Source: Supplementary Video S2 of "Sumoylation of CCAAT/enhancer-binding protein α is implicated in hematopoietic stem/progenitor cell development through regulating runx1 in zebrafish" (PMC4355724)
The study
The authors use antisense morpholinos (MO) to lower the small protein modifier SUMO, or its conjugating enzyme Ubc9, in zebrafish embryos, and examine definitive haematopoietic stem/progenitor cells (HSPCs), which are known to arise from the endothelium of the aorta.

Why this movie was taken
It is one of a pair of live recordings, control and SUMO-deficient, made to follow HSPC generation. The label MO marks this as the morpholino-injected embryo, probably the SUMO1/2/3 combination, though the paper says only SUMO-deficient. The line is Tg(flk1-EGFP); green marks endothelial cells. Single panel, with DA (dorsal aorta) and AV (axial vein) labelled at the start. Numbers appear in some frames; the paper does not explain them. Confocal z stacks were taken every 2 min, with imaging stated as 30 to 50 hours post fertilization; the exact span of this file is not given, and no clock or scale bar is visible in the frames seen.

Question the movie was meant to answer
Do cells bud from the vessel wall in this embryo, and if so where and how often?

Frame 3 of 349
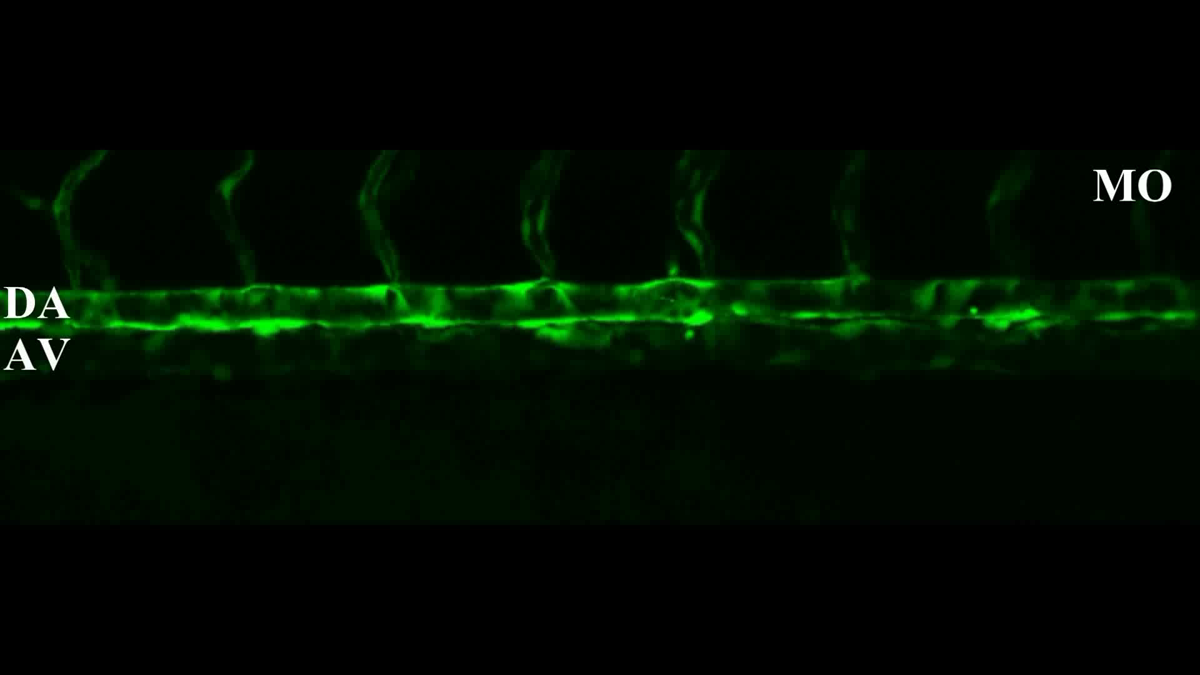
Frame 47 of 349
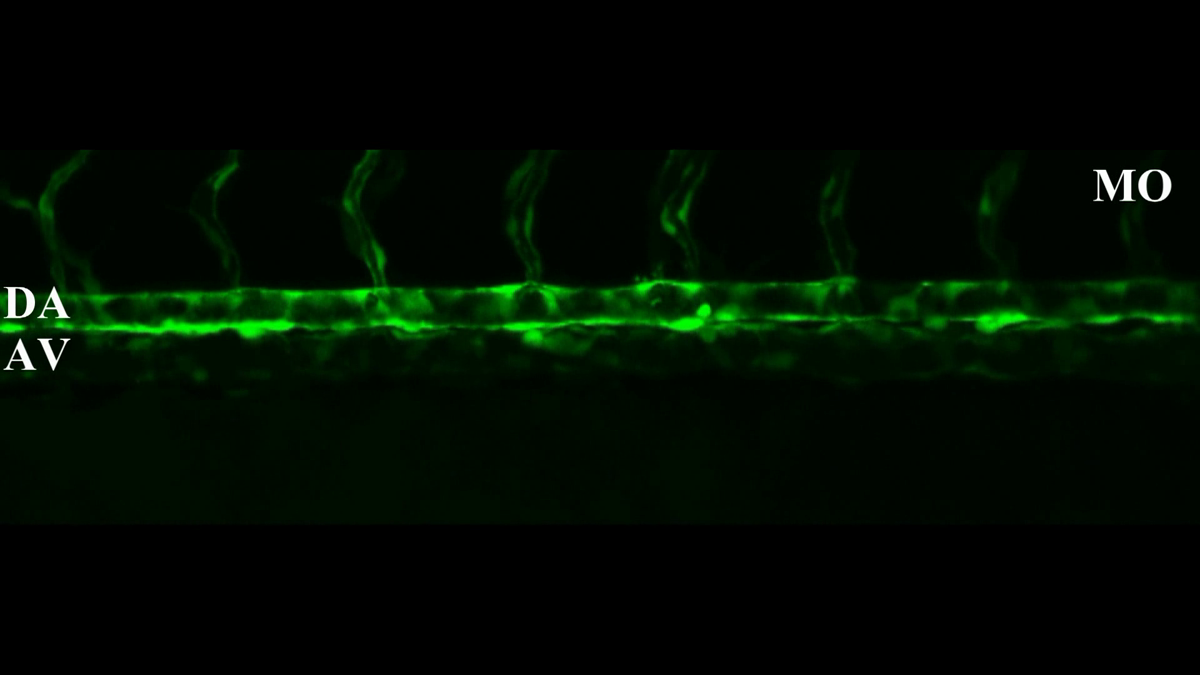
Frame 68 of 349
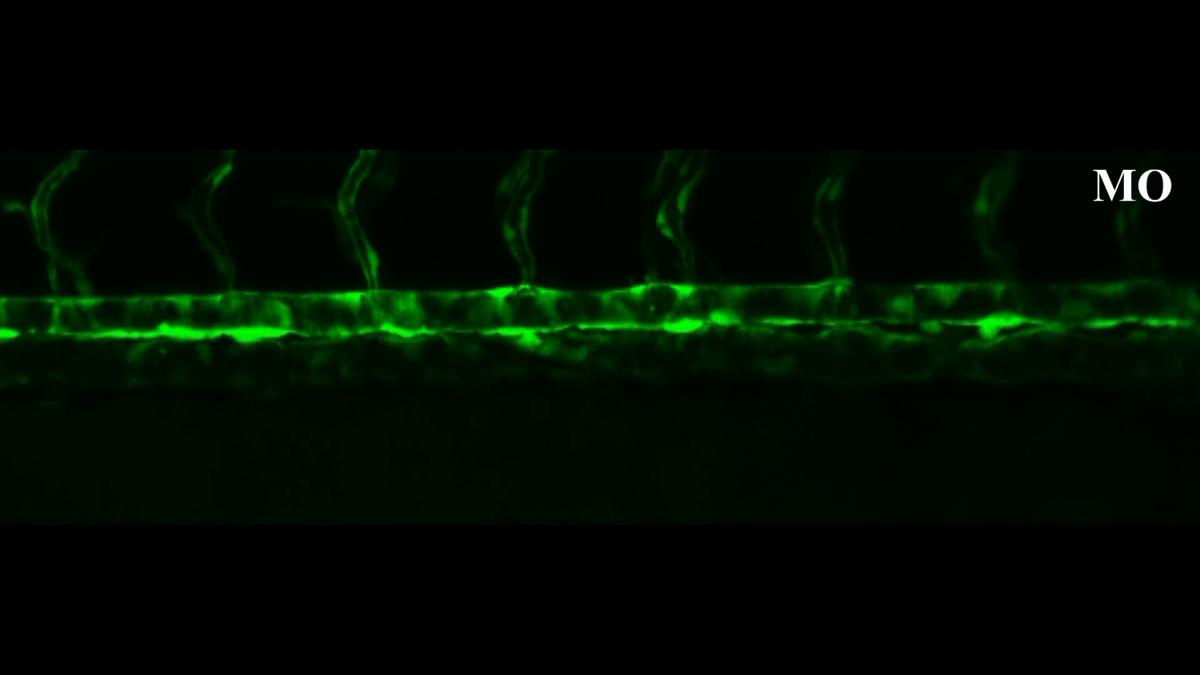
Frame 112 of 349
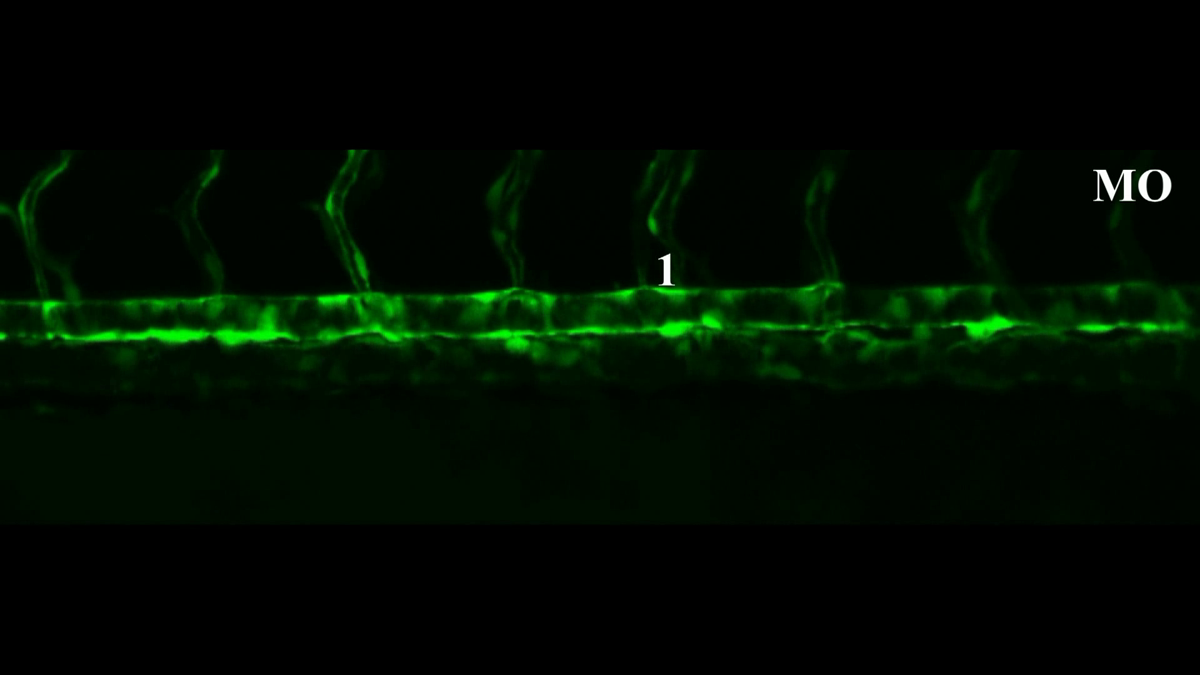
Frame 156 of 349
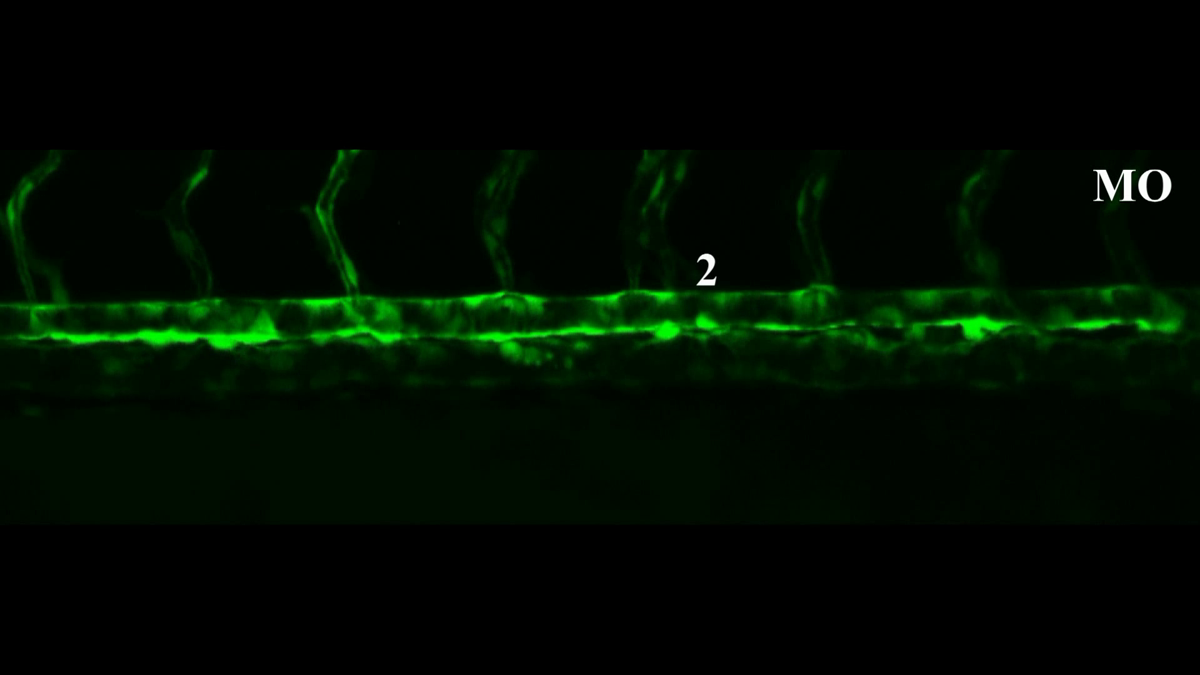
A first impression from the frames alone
Bright rounded cell forms on the luminal side and is lost within about one stack. Seen: a bright strip on a thick floor cell becomes two-lobed by 38 and a sphere by 45-47. It creeps toward the sixth vessel and is gone by 59, leaving no fragments. Known: normal zebrafish HSPC exit goes toward the vein side, so a luminal exit is unusual; cells emerging into the lumen and bursting are described in embryos without flow (PMC6105311). Inference: this could be reversed-polarity emergence, extrusion of a stressed cell, or a lodged blood cell letting go. The slow build-up from a strip on the floor cell favours a wall origin over a passing blood cell.

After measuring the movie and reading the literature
Aortic wall cells round up into the bloodstream
In one SUMO-depleted zebrafish embryo, two cells of the aorta's wall slowly gathered into bright balls on what looks like the blood-facing side and then vanished within two to four minutes, whereas normal blood stem cells leave toward the vein.

The aorta's floor is where zebrafish blood stem cells form, and they normally leave toward the vein. The first reader noticed a bright cell that seemed to form and leave on the blood-facing side. No z slices, flow readout or death marker exist here, so exit direction and fate cannot be tested. What can be tested, the sequence itself, holds up.

A dim stretched wall cell beside the fifth intersegmental vessel, tied to the roof by a strand, gathers above a thick floor cell from about frame 10. It is two-lobed by 38, a compact ball at 47 (not yet at 45), moves about 20 pixels toward the next vessel, and is lost between 57 and 59. Many video frames are duplicates, so that loss is one stack, nominally 2 min.

Scanning the whole movie gave a second, clearer case. A floor cell near x 950 withdraws its tail, domes into the lumen for about 39 stacks, is fully round at 241-242, a dim remnant at 243 and gone at 244, with the neighbouring wall unchanged. Light in the dome halves and stays low; a nearby box does not change. For the first event the same test is inconclusive: a neighbouring box also fell, the segment recovered by 65, and the floor stayed bright.

The count is two events in one morphant against none in one control, scored unblinded. The control does hold a smaller body on the luminal floor that creeps and vanishes, but it arrives between two successive images, 33 and 34. So vanishing luminal balls are not special to the morphant, and no difference between conditions is claimed.

The best explanation, at about 60%, is luminal release of wall cells. Whether they are stressed cells being extruded or stem-cell precursors leaving the wrong way is open: compaction, lobes and nearby debris favour stress; the hemogenic site favours emergence. A lateral-wall position is not excluded, and wash-out is inferred.

The source paper counts buds; in the passages and Fig. 3 it mentions no exit direction, numbers neither event while it happens, and tested death only in the tail niche at 72 hpf. The nearest known result is luminal emergence in embryos without blood flow, never seen in those controls (PMC6105311). What is left as new is two candidate cases in a SUMO-depleted embryo with an open-looking lumen; seven searches found no such report. The decisive test is single-plane imaging with flow, blood and death markers, scored blind in control, morphant and p53-deficient morphant embryos.

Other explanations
1) Lodged circulating cell letting go: about 20% for event 1, under 10% for event 2. For: the control shows this (absent at 33, present at 34, rounded by 42, creeping until 91, dim or gone at 92-93; 56 stacks; half-max 7.5-11 px). Creeping along the floor in event 1 resembles it. Against: that body arrives in one stack; the MO bodies build up over tens of minutes, and event 2 is first seen as part of the floor. 
2) Sideways or vein-side exit, or reabsorption into the wall, misread in projection: about 15%. The body could sit on the lateral wall; in event 1 the floor stays bright. A dim vein-side cell near x~700 also changes abruptly at 45, but it was present beforehand. Not excluded without z slices. 
3) Burst between stacks with debris washed off: about 5-10%; the dim remnant at 243 fits this, or a cell leaving part-way through a stack. 
4) Mitotic rounding: under 5%; two lobes, but no two daughters persist. 
5) Video or focus artefact: under 2%.

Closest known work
PMC6105311 (opened passages), nearest: in flow-less sih morphants, ovoid floor cells bulge into the lumen and emerge to the sub-aortic space or into the lumen (3 of 3 movies), never seen in their controls; two released cells burst. Same: rounded luminal release from the floor. Left as new: two candidate cases in one SUMO-morphant embryo whose lumen looks open (flow not measured), lost without visible pieces. It also cites fragmentation on runx1 knockdown (Kissa and Herbomel 2010, not opened). 
PMC11136496 (opened passages): a round, unpolarised emergence type is normal; states that zebrafish cells extrude to the sub-aortic space, not the lumen. 
PMC10362509 (opened passages): mcm10 morphants have TUNEL-positive death in the dorsal aorta at 32 hpf, with p53-dependent HSPC loss; no luminal exit in the passages read. 
PMC11537755 (opened passages): cebpa null mutants have excess HSPC apoptosis in the CHT at 3 dpf; no luminal exit in the passages read. 
PMC13020419 (opened passages): sclerotome cells enter the aortic lumen directly, more when endothelial haematopoiesis fails; an alternative source, but here the cells start as flk1-positive wall cells.

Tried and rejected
Luminal and vein-side kymographs of both movies. The first two control versions followed the vein or hit the search limit and were discarded; a check tracks the aortic floor. The MO kymograph picks up both events; the control one picks up the small creeping body, but its power to detect a slow dome in the control was not tested. Other bright luminal traces in the MO movie (x~265 frames 83-200; x~345 frames 298-312) are wall cells changing shape. Control traces at x~550 and x~720 near frames 50-70 are shape changes at a vessel base. The light balance of event 1 was tried as proof of wall origin and release and is rejected as inconclusive. Sphere area by threshold merged with the floor cell until frame 51, so half-maximum boxes were used; the event 2 box cuts its body, so no size is given. No calibrated scale, so sizes stay in pixels.

